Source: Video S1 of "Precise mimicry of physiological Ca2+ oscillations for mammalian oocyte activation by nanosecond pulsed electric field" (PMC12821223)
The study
The authors apply nanosecond pulsed electric fields (nsPEF) of different strengths to mature mouse oocytes, and later to human oocytes, and follow calcium, oocyte activation and early development, with the aim of finding a physical method of artificial oocyte activation.

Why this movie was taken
It belongs to the first set of experiments, which compare the calcium response at low, medium and high field intensity. This one is the medium-intensity condition. The round green objects are cumulus-free mouse (ICR/CD-1) metaphase II oocytes loaded with Fluo-4 AM, a cytoplasmic calcium dye (green, brighter when calcium rises). They lie in a home-made confocal dish with parallel electrodes 1 mm apart. By the methods, the stimulus is 10 pulses of 10 ns, about 1 s apart, at about 20-21 kV/cm, given after about 1 min of baseline; the exact pulse time and the electrode polarity are not marked in the frames shown. Single panel, laser scanning confocal, one image about every 4 s; the printed clock runs from 0 to about 26 min 40 s. Scale bar 100 µm.

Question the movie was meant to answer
How does cytoplasmic calcium in the oocytes behave over time and space before and after medium-intensity pulses, and do the oocytes differ from one another?

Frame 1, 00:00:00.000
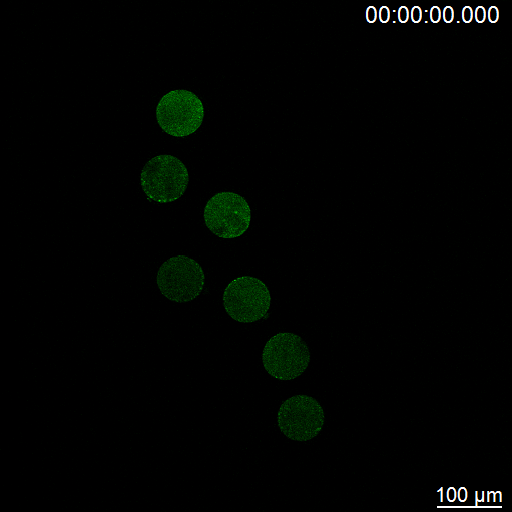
Seven mouse oocytes, each about 70 µm across, rest at metaphase II, the arrest in which an egg waits for sperm. From other work, Emi2 holds this arrest by inhibiting the APC/C and so keeping cyclin B-CDK1 active. At fertilization, sperm PLCζ generates IP3, which opens IP3 receptors on the endoplasmic reticulum and sets off repeated calcium spikes. These act through CaMKII to destroy Emi2, restart meiosis and release cortical granules. The experiment asks whether nanosecond pulses can replace the sperm's calcium signal. Such pulses are thought to open tiny pores in the plasma membrane, and possibly in the ER, so calcium could come from the medium, the stores or both.

The oocytes are now at unstimulated baseline: Fluo-4 is dim throughout each round, intact cell, with no wave or bright side, as expected when pumps keep cytosolic calcium low. Baseline brightness differs, highest in the oocyte at one end of the row and lowest in one near the middle. Because Fluo-4 is a single-wavelength dye, uneven loading or focal depth could explain this as well as different resting calcium, so each cell is best judged against its own baseline. Small bright puncta, mostly near the cortex, are probably dye trapped in organelles rather than local calcium release.

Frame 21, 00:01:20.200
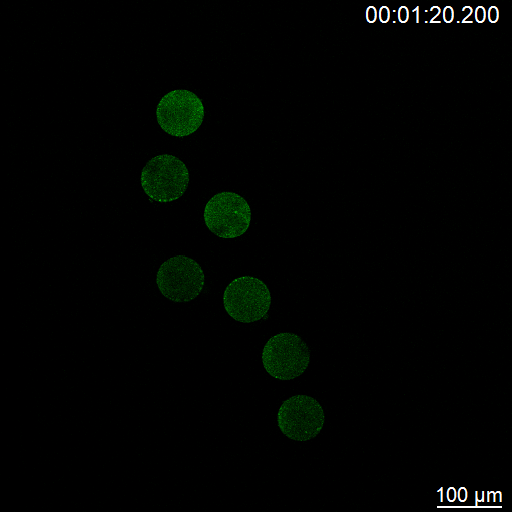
All seven oocytes hold a steady resting calcium until at least 1:16, and the response begins within the image taken at 1:20. Up to then each cell's Fluo-4 varies by only about 1%, with no spontaneous spike or wave, so pumps and leaks are in balance.

At 1:20 the second to seventh oocytes brighten along the same flank, the one facing away from the open part of the dish: its outermost edge rises by roughly a quarter to a half, while the opposite half does not change. The first shows only a trace of this. The seventh shows it most, perhaps because the scan reached it last, when the rise was further along. The timing fits the pulses, although no mark confirms it.

A shared side in separate cells points to the field's direction. Calcium is probably crossing a membrane permeabilized at one electrode-facing pole, since sperm-like release has no reason to start on the same side in every cell. In other cells, electrical pulses cause stronger calcium uptake at either the anode or the cathode side, depending on the pulse (PMC8588460), so the side does not reveal the polarity. All the cells stay round and intact.

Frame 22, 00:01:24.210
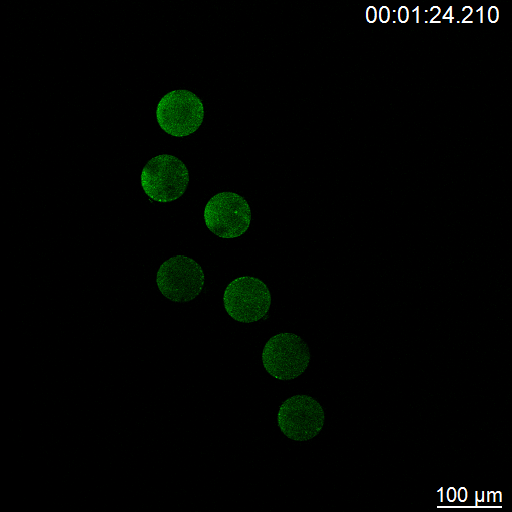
All seven oocytes now take a steep, one-sided calcium rise, in the same few seconds and on the same flank, the one facing away from the open dish. In the quarter of each cell next to that flank, Fluo-4 reaches about 1.4 to 2.5 times baseline, against only 1.05 to 1.16 on the opposite side. The second oocyte responds most, with its whole-cell signal up by nearly 60%; the other six rise by 20 to 30%, the sixth least. The dim fourth to seventh oocytes share the response fully, though their low starting brightness hides it from the eye.

Gradients that are highest at the cortex suggest calcium entering through a permeabilized membrane and spreading inward, although release from pulse-opened cortical ER, or entry through voltage-gated channels, could look similar. Because the flank is common, the field rather than each cell's own physiology sets where calcium appears; membrane susceptibility or clearance probably sets how much. A sperm's first wave crosses a mammalian egg from the entry point in about 10 s (PMC5891639), and its site differs from egg to egg, unlike this shared flank. All the cells remain round and intact.

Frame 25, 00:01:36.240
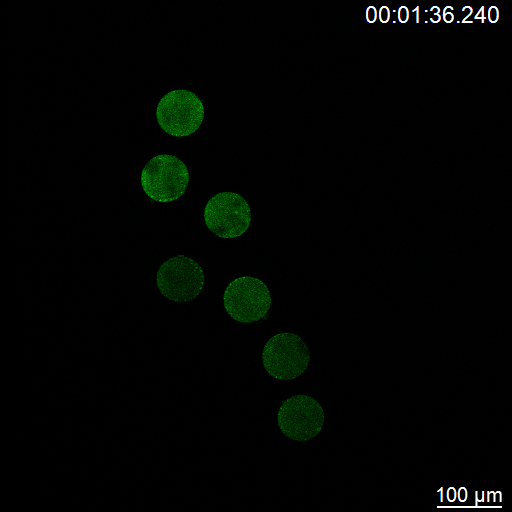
The oocytes even out their one-sided calcium, and they split into one cell that keeps gaining and six that start to clear. In the second oocyte the flank quarter eases from about 2.5 to 2.2 times baseline over 12 s while the opposite quarter climbs from about 1.2 to 1.6, so the cell as a whole rises to about 1.8. Diffusion from the flank explains part of this, but the growing total needs a continuing supply, through pores still open or from the ER.

In the other six, the whole-cell signal crests at 1:24 to 1:28 and has begun to fall by 1:36, least in the fifth, and the difference between the two sides shrinks to about half or less in most of them. Pumps and mitochondria are probably already removing calcium faster than it arrives, which suggests that entry was brief and that most pores are closing.

Dark patches near the cortex of the second and third persist while the surrounding calcium evens out, so they are probably regions poor in dye, such as the spindle area or organelle clusters, rather than low-calcium pockets. No regenerative wave follows in any cell.

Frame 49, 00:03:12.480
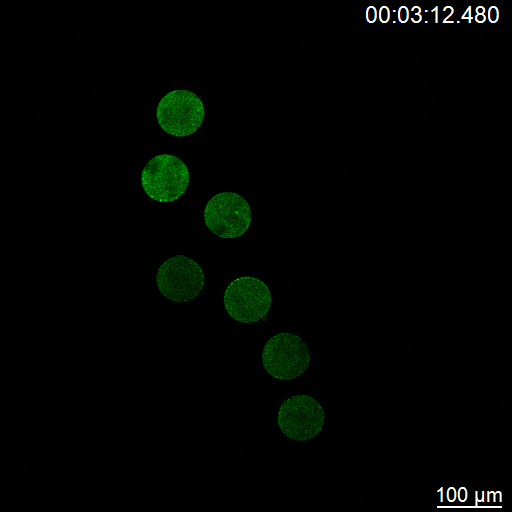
Six oocytes settle onto a low calcium shelf, then all seven are hit by a second abrupt, synchronous rise. By about 2:12 the first and third to seventh have fallen back to roughly 1.1 to 1.2 times baseline, yet none returns fully, so a small leak probably persists against the pumps. The second holds near 1.85 and creeps up to about 1.95 by 3:00, showing that supply still exceeds clearance there.

Between about 3:04 and 3:08 every oocyte jumps together, within one or two images. The rise is again strongest on the flank facing away from the open dish, most clearly in the first and fourth, and by 3:12 the second stands at about 2.3, the fourth and fifth near 1.4 and the others at 1.2 to 1.35. A lamp or focus change would not favour one side of each cell, so this is a second shared stimulus to the membrane. A second pulse train is the likeliest cause, but nothing in the movie marks one.

The second response starts from raised calcium in every cell, so stores and pumps may already be altered by the first.

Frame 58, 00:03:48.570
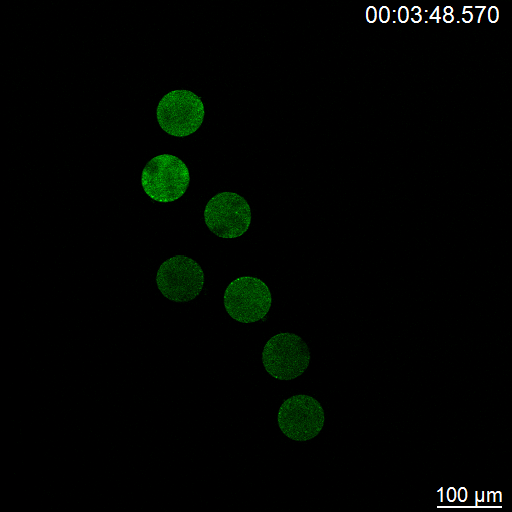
After the second shared rise the oocytes diverge, and four of them keep gaining calcium across the whole cell. From 3:12 to 3:48 the second climbs from about 2.3 to 2.7 times baseline, and the fourth, fifth and seventh each climb from about 1.4 to 1.6. The first gains only slightly, to about 1.35, the sixth stays level near 1.22, and the third slips to about 1.20.

The flank gradients shrink while these totals rise, so calcium is no longer simply spreading from one side. Either pores in four of the cells remain open enough to outpace the pumps, or the entering calcium is releasing more from the ER. In other work, calcium itself opens IP3 receptors, so a leak that raises the cytosol can recruit store release; nothing here separates the two sources.

The cells received their stimulus together and on the same side, so their different courses probably reflect store content, receptor sensitivity or pumping in each oocyte. The range, from loss to steep gain, is not explained by lamp drift. All seven remain round and intact, so gross rupture is not the cause of the sustained supply.

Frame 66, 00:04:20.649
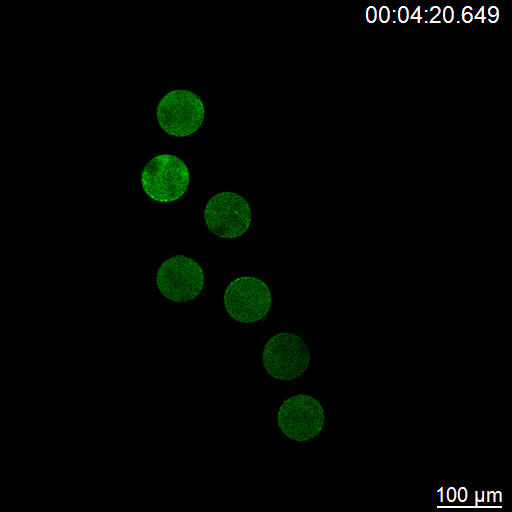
The fourth oocyte accelerates into a strong whole-cell calcium rise, the steepest so far in any cell since the shared stimuli. Its Fluo-4 climbs from about 1.6 to 2.35 times baseline in 32 s, fastest near 4:05. The flank that first took up calcium leads the rest of the cell by only a few seconds. Entry through resealing pores should slow with time, so an upstroke that speeds up about a minute after the second stimulus suggests positive feedback, probably calcium-induced release through IP3 receptors in the ER.

The seventh makes a similar, smaller rise to about 1.87, and the fifth levels off at about 1.63. The second approaches its own crest near 2.8. The first and sixth edge up to about 1.37 and 1.26, and the third stays flat, so neither illumination nor focus accounts for the fourth's rise.

The rise is still much slower than sperm-driven release, whose later spikes climb in about 1 s (PMC5891639). Feedback here is therefore probably weak, perhaps because IP3 has not been raised as a sperm would raise it.

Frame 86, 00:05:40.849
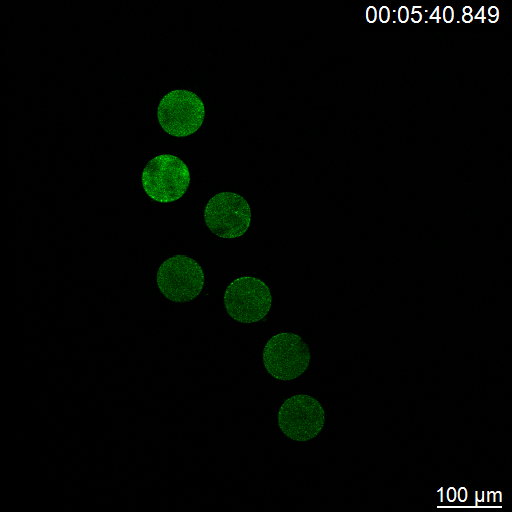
Four oocytes reach their calcium crests and begin to clear, while the first and sixth take over the rise. The fifth crests at about 4:25 (1.6 times baseline), the seventh at 4:29 (1.9), the fourth at 4:33 (2.4) and the second at 4:49 (2.8). By 5:40 the seventh and fifth have lost much of their gain, at about 1.6 and 1.4, whereas the fourth is still near 2.15 and the second near 2.75.

This asymmetric shape, a faster climb and slower fall, suits a burst of release or entry that ends while SERCA, plasma-membrane pumps and mitochondria work it off. The fourth and second clear most slowly, so some leak or release probably continues in them.

The sixth starts late, climbing from about 1.26 to 1.5 across nearly all its cytoplasm. A dim patch at one cortical edge stays in place, as a dye-poor region such as the spindle area would. The first rises more gently, to about 1.45, and the third does not change. The near-coincident crests follow the shared stimulus, whereas the sixth shows that a cell can delay its release. All remain intact.

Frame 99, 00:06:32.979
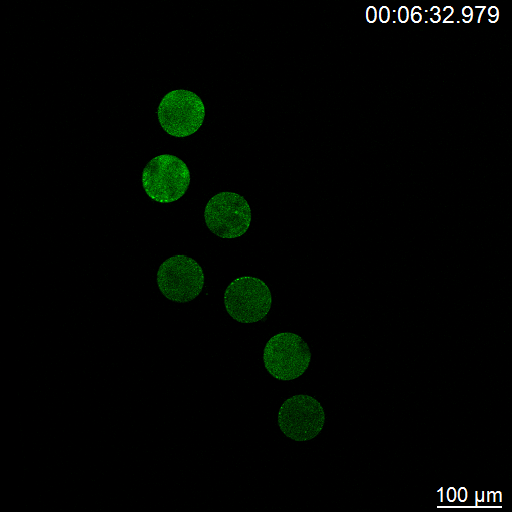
The sixth oocyte completes a delayed calcium rise, going from about 1.5 to 1.9 times baseline and cresting at 6:29, some three and a half minutes after the second shared stimulus. It climbs fastest near 5:55 and brightens throughout its cytoplasm around the fixed dye-poor patch, with no cortical crescent or resolved front. A rise that starts slowly and then speeds up, long after the membrane was last perturbed, fits calcium release from the ER that feeds on itself better than entry through fresh pores.

Its neighbours move the other way, so brighter illumination cannot explain it. The seventh falls from about 1.6 to 1.3, the fifth to about 1.35 with its decline already ended, the fourth to 2.0 and the second to 2.6, as pumps and mitochondria clear their earlier loads. The first reaches a gentle crest of about 1.5, and the third stays near 1.2.

The upstroke lasts tens of seconds, far longer than a sperm-driven spike. Each oocyte now follows its own schedule, which suggests that internal store and pump dynamics have replaced the shared stimulus in setting the timing.

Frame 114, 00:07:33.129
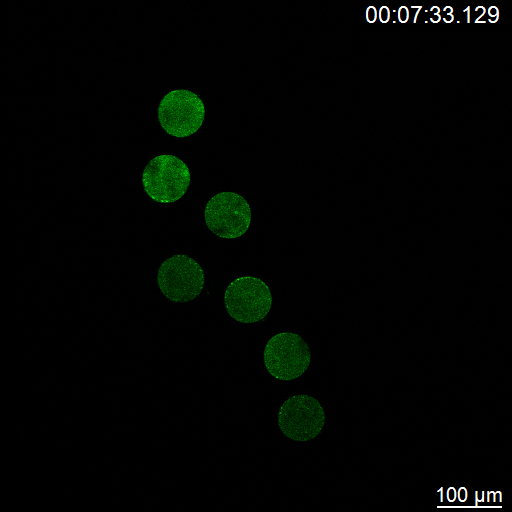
Most oocytes are clearing calcium. The sixth falls from about 1.9 to 1.6 times baseline within a minute of its crest, and its dye-poor cortical patch stays in place while the cytoplasm dims around it. The fourth drops from about 2.0 to 1.7, the second from 2.6 to 2.3, and the first starts down from its gentle crest near 1.5. SERCA and plasma-membrane pumps, with mitochondrial uptake, are probably overtaking releases that have ended.

The seventh reaches the bottom of its fall at about 7:29, near 1.27, and remains above its pre-pulse level. The fifth bottomed earlier, at about 6:41, and is already turning up again to about 1.4. These opposite directions exclude bleaching or a lamp change as the main cause.

The second clears the most slowly and has never shown a separate release, so its course looks like one large load draining through a closing leak. The third keeps its flat, modest elevation. No cell falls all the way back, which suggests a lasting leak or a higher resting set point, although slow changes in dye could also raise the floor.

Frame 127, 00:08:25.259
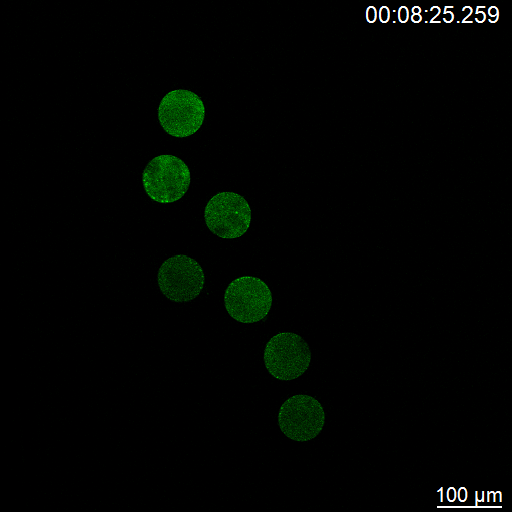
The fifth and seventh oocytes begin a second calcium rise while their neighbours go on clearing. The fifth climbs from about 1.4 to 1.5 times baseline, nearly four minutes after its first crest, and the seventh starts up more slowly from about 1.26 to 1.32. Both brighten through the whole cytoplasm, with no crescent at the flank that first admitted calcium. This argues against another shared stimulus and favours release paced inside each cell.

The sixth falls from about 1.6 to 1.3, the fourth from 1.7 to 1.45 and the second from 2.3 to 2.0, so illumination cannot explain the fifth's gain. The fourth and sixth are nearing the bottom of their first large transients, with SERCA, plasma-membrane pumps and mitochondria restoring a low cytosol.

A second rise after clearance is what a slow calcium oscillator would produce, with the cytosol or stores recharging until IP3 receptors open again. With one repeat per cell, this is only a suggestion. The first settles toward 1.37 and the third stays near 1.2.

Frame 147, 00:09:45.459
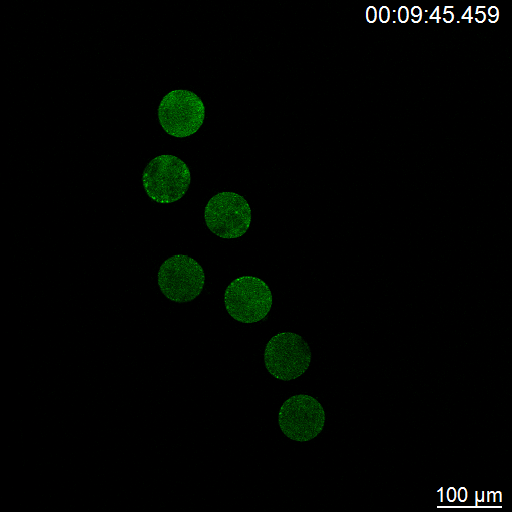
The fourth oocyte recharges and fires a second large calcium rise. It bottoms near 1.43 times baseline at about 8:41, creeps upward for almost a minute and then accelerates, reaching about 1.9 at 9:45, where it is still climbing at its fastest. The whole cytoplasm brightens nearly together, with no crescent or resolved front. In fertilized eggs, too, a slow pacemaker rise precedes an abrupt, regenerative upstroke (PMC6423007), so calcium-induced release through IP3 receptors is the likely source, even though this upstroke is far slower than a sperm's.

The seventh makes its own second rise, from about 1.3 to 1.56, and the fifth crests at about 9:17 near 1.65 before turning down slightly. The sixth reaches its low point of about 1.24 at 8:45 and starts to creep up, while the second keeps draining from about 2.0 to 1.7. These separate courses exclude a lamp change.

Four oocytes have now risen again or begun to, on their own schedules and without a shared onset. The second, which took the largest early load, has not. The first and third hold nearly level, and all seven remain intact.

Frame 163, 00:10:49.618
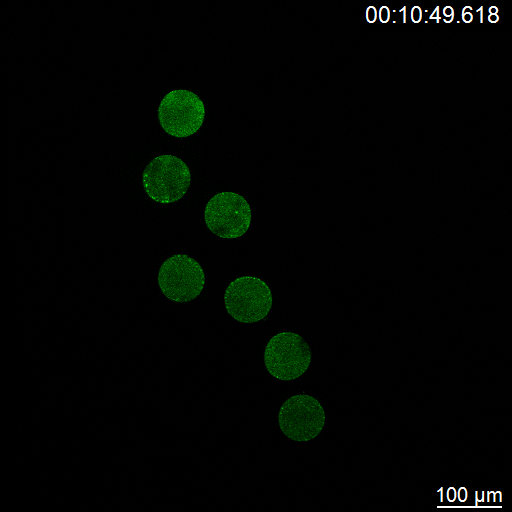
The fourth oocyte completes its second large calcium rise, cresting at about 10:10 near 2.5 times baseline, some 5.6 minutes after its first. It needs about 25 s for the second half of the climb but more than a minute for half of the fall, and is down to about 2.2 by 10:49. Release therefore probably ends quickly, while SERCA, plasma-membrane pumps and mitochondria empty the cytosol more slowly.

The seventh crests almost with it, at 10:18 and about 1.67, lower than its first crest of 1.87, and then falls to about 1.45. The fifth falls from 1.6 to 1.4. As these three clear, the sixth speeds up from about 1.3 to 1.64, across its whole cytoplasm around the fixed dye-poor patch, roughly as steeply as anywhere in its first rise.

Rising and falling neighbours rule out lamp drift. The sixth's late start, with no signal passing along the row, suggests that each oocyte keeps its own clock. The second drains further, to about 1.57, and the first holds near 1.34. The third edges up to about 1.27, the only slow gain among the non-cycling cells.

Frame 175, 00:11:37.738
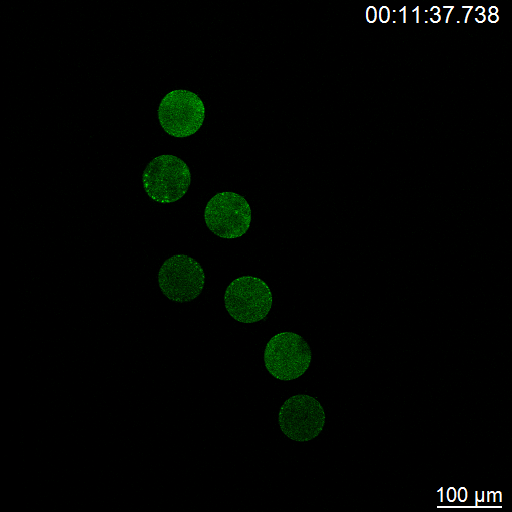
The sixth oocyte crests in its second calcium rise as the fourth and seventh empty. The sixth tops out at about 11:18 near 1.9 times baseline, as high as its first crest 4.8 minutes earlier, and eases to about 1.83 by 11:37. It again brightens throughout the cytoplasm around the dye-poor patch. A repeat at full height suggests that its releasable store refilled between the two rises.

The fourth falls steeply, from about 2.2 to 1.5 within 48 s, leaving its rim puncta more distinct against the dimmer cytoplasm. The seventh falls from about 1.45 to 1.17, close to its pre-pulse level. SERCA, plasma-membrane pumps and mitochondria are clearly outrunning supply in both, and the lower plateau the seventh reaches fits a leak that has mostly closed.

The fifth stays level near 1.4, and the first and third near 1.35 and 1.28. The second, at about 1.56, has almost stopped draining, so it is settling at a raised plateau rather than returning to its starting level. Two full transients in the fourth and sixth and two in the seventh, crested at different times, favour cell-autonomous oscillation over a common cause.

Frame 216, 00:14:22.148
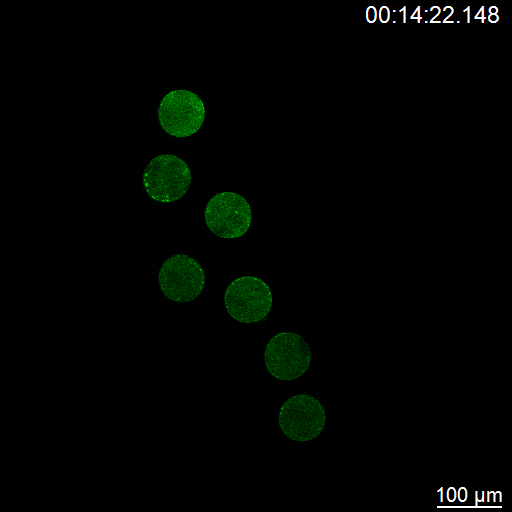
The sixth oocyte clears its second calcium transient while the fourth recharges and starts a third. The sixth falls from about 1.8 to 1.2 times baseline, fastest near 12:18, and is flat from about 13:20, as expected when SERCA, plasma-membrane pumps and mitochondria overtake a release that has ended. Its dye-poor cortical patch remains in place.

The fourth reaches its low of about 1.31 at 12:22, creeps up for well over a minute and then accelerates to about 1.8 at 14:22, where it is near its fastest. The slow ramp followed by a steep upstroke repeats its previous rise closely. Such a ramp could be a refilling store, but in mouse eggs driven by the sperm factor PLCζ the creeping cytosolic calcium itself is argued to set the pace (PMC5891639).

The seventh makes only a low, slow swell, from about 1.17 to 1.28, so its successive rises have been shrinking. The third passes a broad, shallow maximum near 1.28 at about 12:10. The second flattens near 1.46, still well above its pre-pulse level, and the fifth drifts down to about 1.34. The first stays near 1.34, and all seven remain intact.

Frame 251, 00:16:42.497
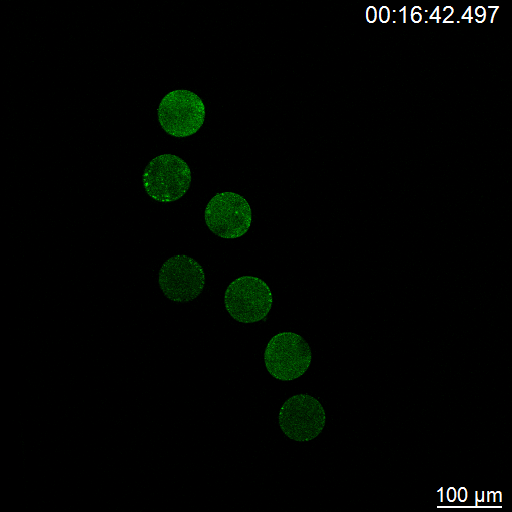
The fourth oocyte crests in a third large calcium transient, and the sixth builds its own third as the fourth empties. The fourth peaks at about 14:46 near 2.4 times baseline, takes a further minute to lose half of that rise, and ends at about 1.3, leaving the rim puncta distinct. A short release followed by slower removal through SERCA, plasma-membrane pumps and mitochondria explains the shape.

The sixth creeps up from about 1.2 for most of these two minutes and then accelerates to about 1.7 at 16:42, near its fastest, with its dye-poor patch in place. The fourth's crests are 5.6 and 4.6 minutes apart. Recurrence at nearly constant height makes drift in signal an implausible explanation. These are probably cell-autonomous oscillations in which IP3 receptors open when calcium passes a threshold, though no blocker tests this.

The seventh passes a low crest of about 1.3 at 14:38 and fades to 1.19, so its oscillation is damping out. The first, second and fifth hold nearly level above baseline, and the third slips slightly. In the third, a punctum on the flank where calcium first rose is growing brighter, perhaps an organelle gathering dye.

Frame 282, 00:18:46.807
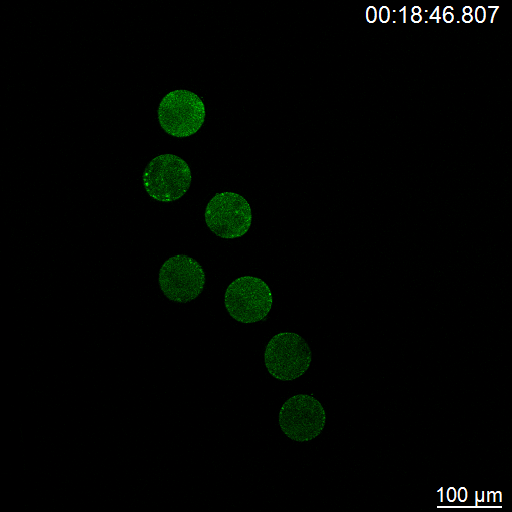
The sixth oocyte completes its third calcium transient, the fourth starts its fourth, and the fifth makes a third, smaller rise. The sixth crests at about 16:59 near 1.77 times baseline, a little lower than before and 5.7 minutes after its previous crest, and is back near 1.19 by 18:43. SERCA, plasma-membrane pumps and mitochondria have again overtaken a release that has ended.

The fourth creeps up from its low of about 1.31 at 16:42 and then accelerates to about 1.8 at 18:46, close to its fastest, across its whole cytoplasm. Each rise in this cell has started from a similar level and steepened in the same way, which supports a threshold for release rather than random leak.

The fifth lifts gently from about 1.31 after 17:30 to a crest of about 1.4 at 18:43. That is more than nine minutes after its second rise, so its rhythm is slow, irregular or failing. The sixth falls while the fourth and fifth rise, so no shared signal or lamp change sets the timing. The seventh stays near 1.17 and the first three near their plateaus. All seven remain round and intact, with no sperm-like spike.

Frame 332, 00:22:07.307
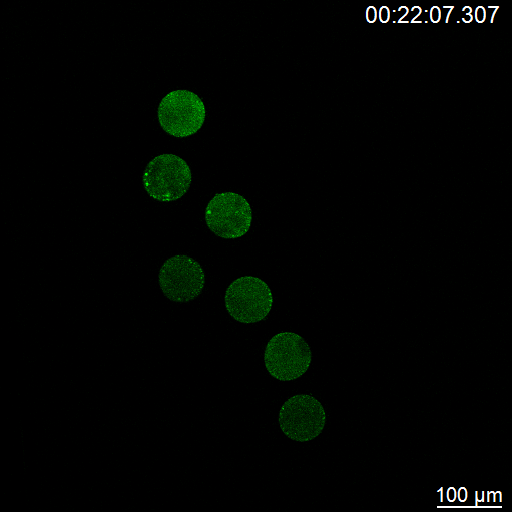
The fourth oocyte finishes its fourth large calcium transient, and the sixth ramps toward its own fourth. The fourth crests at about 19:11 near 2.4 times baseline, 4.4 minutes after the last, loses half the rise by about 20:00 and reaches its low at about 20:51. By 22:07 it has already begun to creep up again, to about 1.4. Supply is brief, and SERCA, plasma-membrane pumps and mitochondria then empty the cytosol over a minute or two.

The sixth stays near 1.2 at first, creeps up over about two minutes, and is accelerating through about 1.43 at 22:07, around its dye-poor patch. Its ramp is longer than in its previous cycle, so it is probably taking longer to reach threshold. The fifth gives back its small rise, falling from 1.4 to 1.25, and the seventh stays near 1.15. These opposite movements argue against lamp drift and a shared trigger.

About a minute of baseline is shorter than one cycle, so this movie cannot show that the pulses started the rhythm. In the third oocyte, the punctum on the once-permeabilized flank keeps brightening while its central bright spot fades; the cause is not visible.

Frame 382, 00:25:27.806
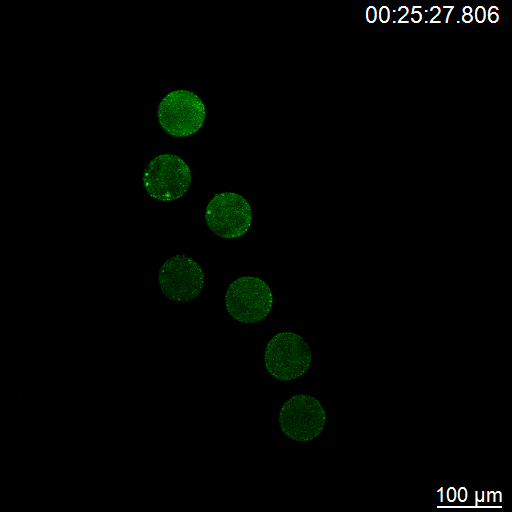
The fourth oocyte fires a fifth large calcium transient, and the sixth crests and clears its fourth. The fourth steepens after a slow ramp, crests at about 23:36 near 2.3 times baseline and is back near 1.33 at the end. Its last three crests lie about 4.4 to 4.6 minutes apart after a longer first interval, and their height has fallen only slightly, from 2.5 to 2.3. The sixth crests at about 22:43 near 1.66, 5.7 minutes after the one before, and is low by 24:16; its crests have declined more clearly, from about 1.9.

The mild damping could mean that stores refill a little less each time, or that a residual leak which helped drive the rhythm is closing. The upstrokes steepen like a regenerative release, but half the climb still takes 25 to 40 s, whereas sperm-driven spikes after the first climb in about 1 s (PMC5891639).

The fifth, seventh and first three oocytes hold nearly level, so neither lamp nor focus drift explains these changes. No oocyte extrudes a second polar body, but in fertilized mouse eggs that usually takes over an hour, so this movie cannot show whether these transients activate the egg.

